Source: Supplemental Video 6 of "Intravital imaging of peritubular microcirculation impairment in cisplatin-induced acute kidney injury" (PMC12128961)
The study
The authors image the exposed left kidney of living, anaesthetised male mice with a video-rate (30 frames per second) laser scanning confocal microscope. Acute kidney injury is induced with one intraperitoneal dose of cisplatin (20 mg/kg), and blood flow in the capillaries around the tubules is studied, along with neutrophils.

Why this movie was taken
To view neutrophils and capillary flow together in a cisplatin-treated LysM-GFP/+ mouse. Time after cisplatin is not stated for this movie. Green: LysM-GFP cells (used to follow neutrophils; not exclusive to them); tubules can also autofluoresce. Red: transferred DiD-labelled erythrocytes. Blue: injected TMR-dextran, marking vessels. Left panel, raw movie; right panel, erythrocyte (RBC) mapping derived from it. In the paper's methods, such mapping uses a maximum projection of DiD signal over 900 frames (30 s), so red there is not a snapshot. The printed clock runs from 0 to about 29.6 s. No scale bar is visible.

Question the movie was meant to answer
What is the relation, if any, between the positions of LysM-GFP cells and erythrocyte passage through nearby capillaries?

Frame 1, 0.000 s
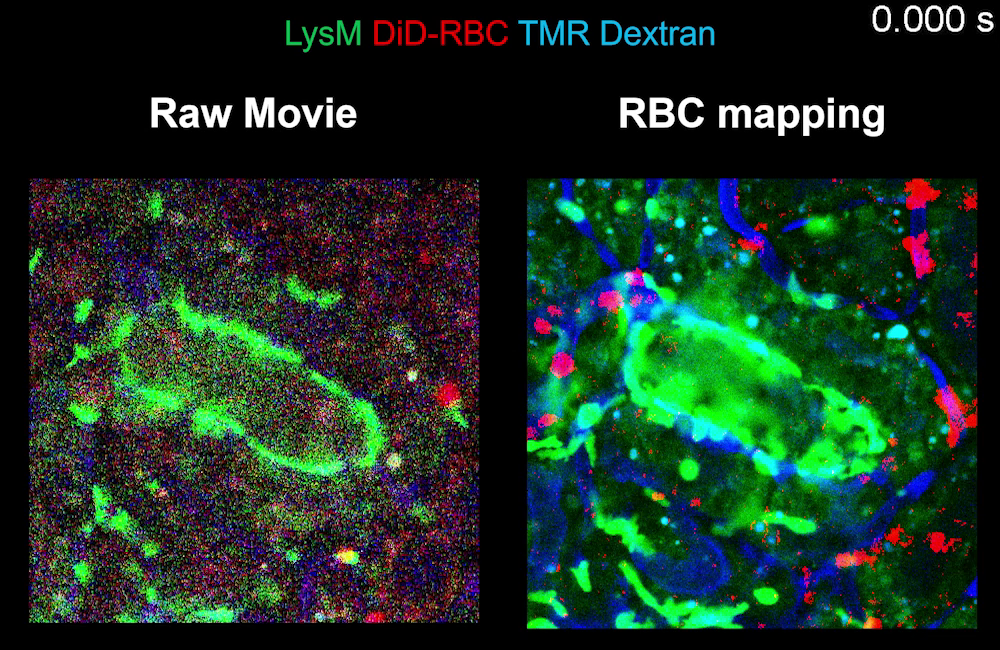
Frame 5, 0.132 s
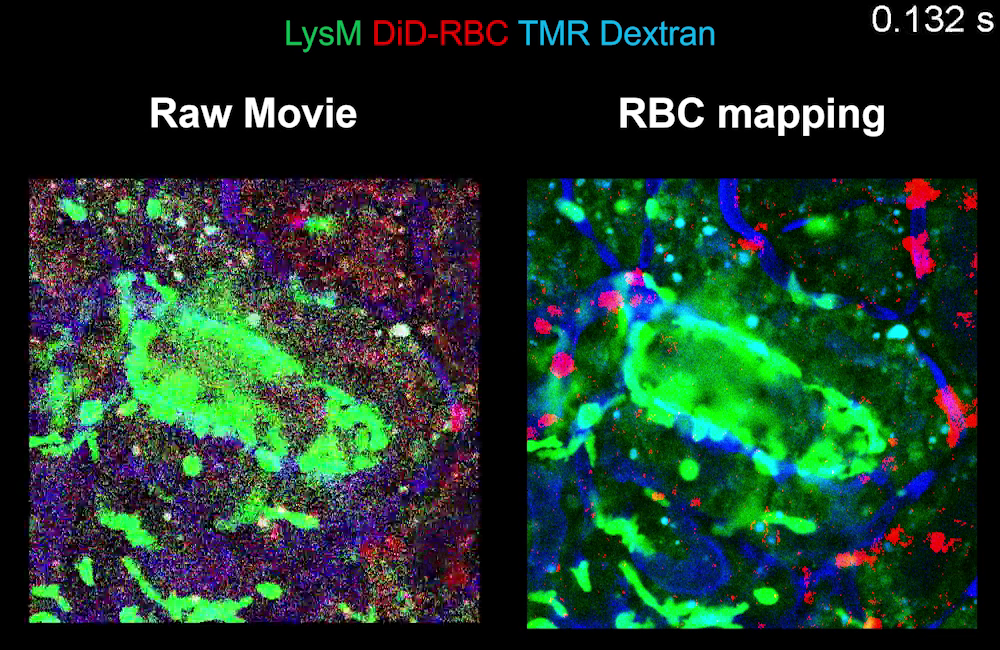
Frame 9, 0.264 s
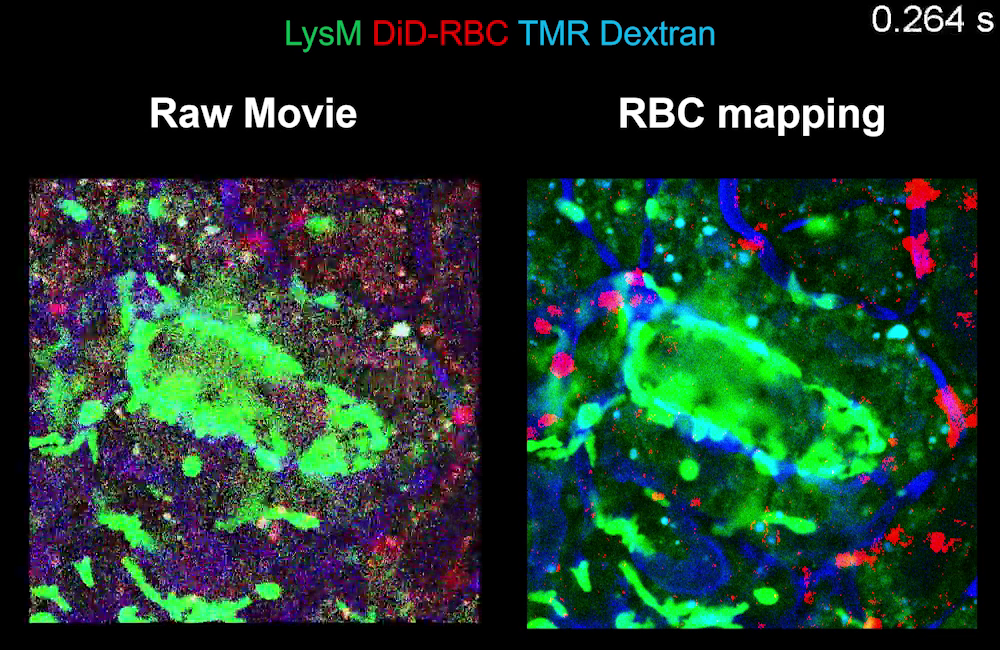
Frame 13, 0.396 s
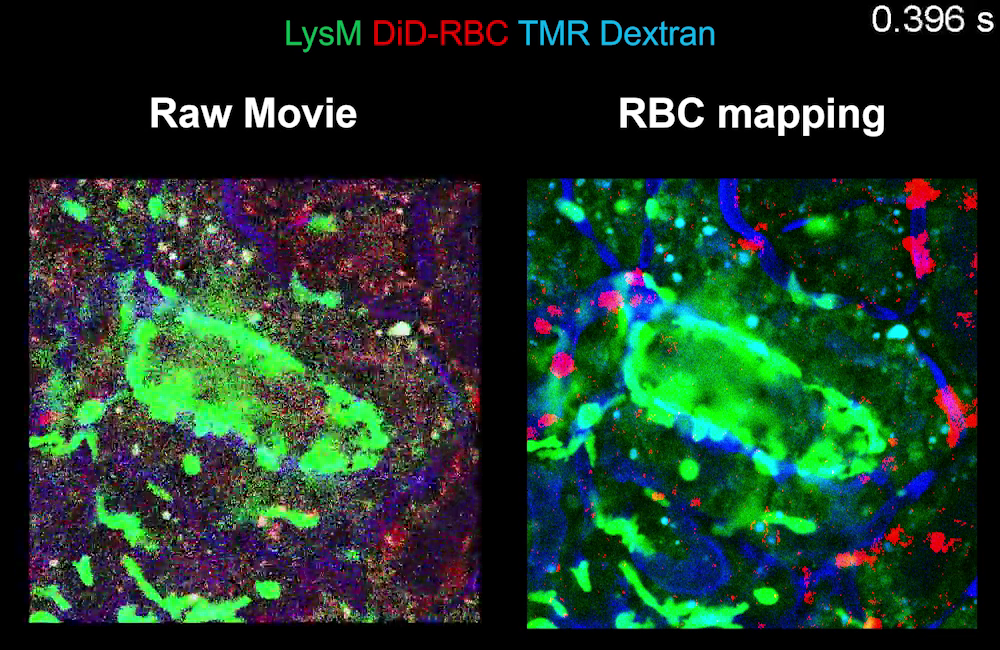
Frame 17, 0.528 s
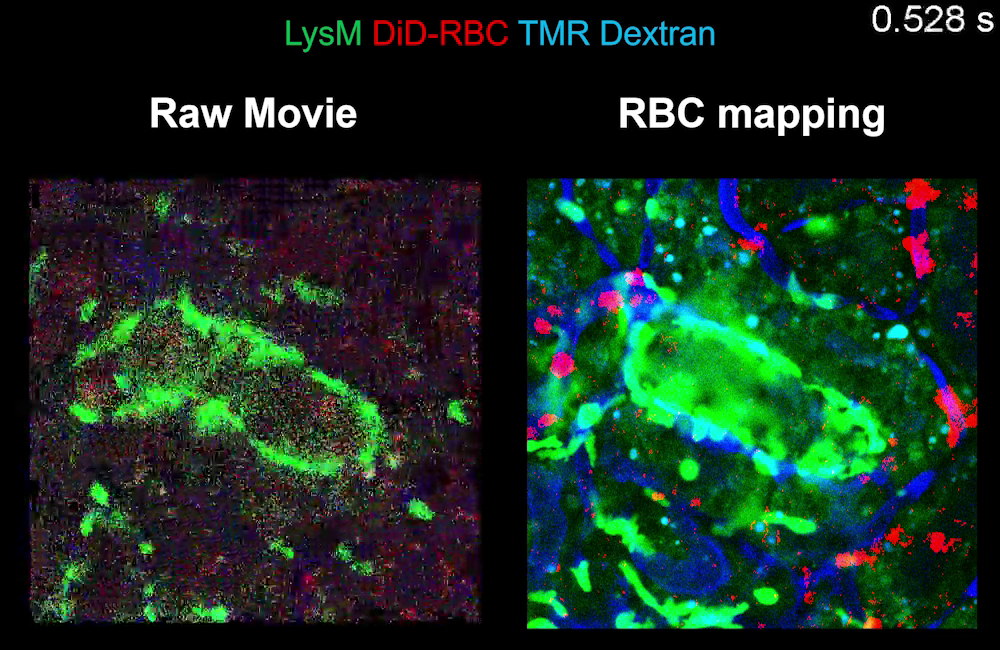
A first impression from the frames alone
A LysM-GFP cell at a capillary fork stays almost free of mapped erythrocytes while the adjoining branch fills: candidate local plug with plasma only. In the map this cell overlaps dextran. Its body, its outward arm and much of the short link to the cuff keep their LysM/dextran appearance to the last sheet frames, while the side capillary starting just below it fills from about frame 77 and the cuff's near end fills too. Plasma present without red cells, next to a busy branch, is the pattern expected if an adherent leukocyte screens cells out and diverts them (known from other microvascular beds). The notes look for obstruction on the mid-flanks, but this fork is a cleaner single-cell candidate and would be hidden in a field-wide average. Plugging is inference: dextran does not prove flow, labelled erythrocytes are few, and the branches may lie at different depths. The transit toward the side capillary at about 29.4 s may cross this link and would weaken the idea.

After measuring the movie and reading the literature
Red cells vanish at one capillary's white cell
In one cisplatin-injured mouse kidney, eight clearly tracked labelled red blood cells ran up a capillary to a GFP-marked cell lying in line with it, and none was seen in the plasma-filled link beyond it over 30 seconds; whether that cell screens them out was not tested.

What could not be tested comes first. There is no z-stack, endothelial label or view of the link without the cell, so cause is untested. This is one fork in one 30-second movie, and none of four other movies opened can repeat it.

The authors use this field to argue that neutrophils around an injured tubule do not obstruct nearby capillaries. The right-hand map cannot judge one fork: breathing brings another depth into focus about twice a second, and the map adds red cells from all depths. I therefore separated raw frames by depth.

In focus, dextran runs from the cuff through a short link, around a rounded LysM-GFP cell, and into a side capillary; the cell looks like a shadow ringed by dye, as a cell in a lumen would. Red cells appear in the side capillary and at the cuff mouth, but not from the neck through the body to the far link. Red cells added to the same frames were detected 99-100% of the time.

The raw frames correct the first reader: flow in the side capillary is towards the GFP cell. Eight arrivals were tracked; two further signals were single-frame. None of the eight was seen inside body or link in the following 16 frames. They fade at the neck without accumulating. The GFP body shifts about 1.7 um towards the link, compatible with the authors' crawling cells.

Three results go against screening. Seven of eight arrivals were followed, 6-10 frames later, by red at the cuff mouth, more than a breath-shifted null gave (mean 0.8, maximum 3), though I chose the window afterwards. In five another red cell was visible nearby; in two I saw none. Second, no dextran-filled escape branch is evident at three depths, so where the red cells go is unexplained; some may slip past the cell out of focus. Third, red-free dextran is not rare here: LysM-poor patches up to 498 px in the map, or 820 px in raw projection, are red-free too. Zero of eight also allows up to about 31% to use the link.

I still slightly favour local screening by an intraluminal cell (0.42), because the link is in focus, dye-filled and empty of red cells between arrivals and cuff-mouth signals.

Fig. 4D appears to contain the gap, unremarked, and the Discussion allows that obstruction 'may have been missed'. The nearest opened paper reports adherent leukocytes with reduced microvascular flow in post-ischaemic kidney. This is a candidate case of a known kind at one fork; it does not overturn the field-level conclusion.

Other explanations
1) Hidden passage (0.25): red cells slip past the cell above or below focus and emerge at the cuff mouth. For: the 6-10 frame lag in 7 of 8, no escape branch seen. Against: 5 of 7 have another visible source, and the link is in focus, with usable frames between neck and mouth (e.g. 611, 613, 615) showing nothing in it. 
2) Geometry (0.18): the feeding vessel turns away in depth at the neck and the link is a separate or low-flow connector. For: cells fade at the neck; diffuse red to the right at frame 889. Against: dye is continuous through the link and no branch is evident. 
3) Plasma skimming by low flow alone (0.10): known in other beds (established knowledge). For: 23% of LysM-poor dextran is also red-free in the map. Not separable here. 
4) Detection or display artefact, or a cell outside the vessel (0.05): argued against by the injection test and the dye shadow.

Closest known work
Nearest opened: PMC10237479 (passages): after renal ischaemia in rats, adherent leukocytes and microthrombi accompany reduced microvascular plasma flow in kidney and other organs. Same: adherent leukocytes in injured-kidney microvessels. Different: ischaemia, and in the passages read red cells are dye-excluding shadows rather than labelled cells followed into one fork. PMC12128961 (source, opened): same field, opposite field-level conclusion. PMC8754422 (review, opened by passages): neutrophils as the main contributor to brain capillary stalls; here red cells keep arriving. PMC11710454 and PMC12077883: abstracts only. PMC6508667: not in the open collection. Left as new: tracked labelled red cells reaching one LysM cell in cisplatin-injured kidney and not being seen in the dye-filled link beyond.

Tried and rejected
1) Tracked detour around the cell: not claimed; the 7-of-8 lag result used a post hoc window, and 5 of 7 had another visible source; it equally suits hidden passage. 2) Threshold 45 with a small kernel gave false body hits (71 in-plane frames), replaced by a larger kernel, threshold 60 and an injection test. 3) Field test: LysM+ dextran pixels are covered less than LysM- ones (60% v 77% in the map; 48% v 67% raw), but the cuff dominates and bleed-through is uncontrolled. 4) A dextran escape branch at three depths: none evident, which goes against geometry and leaves the red cells' exit unexplained.

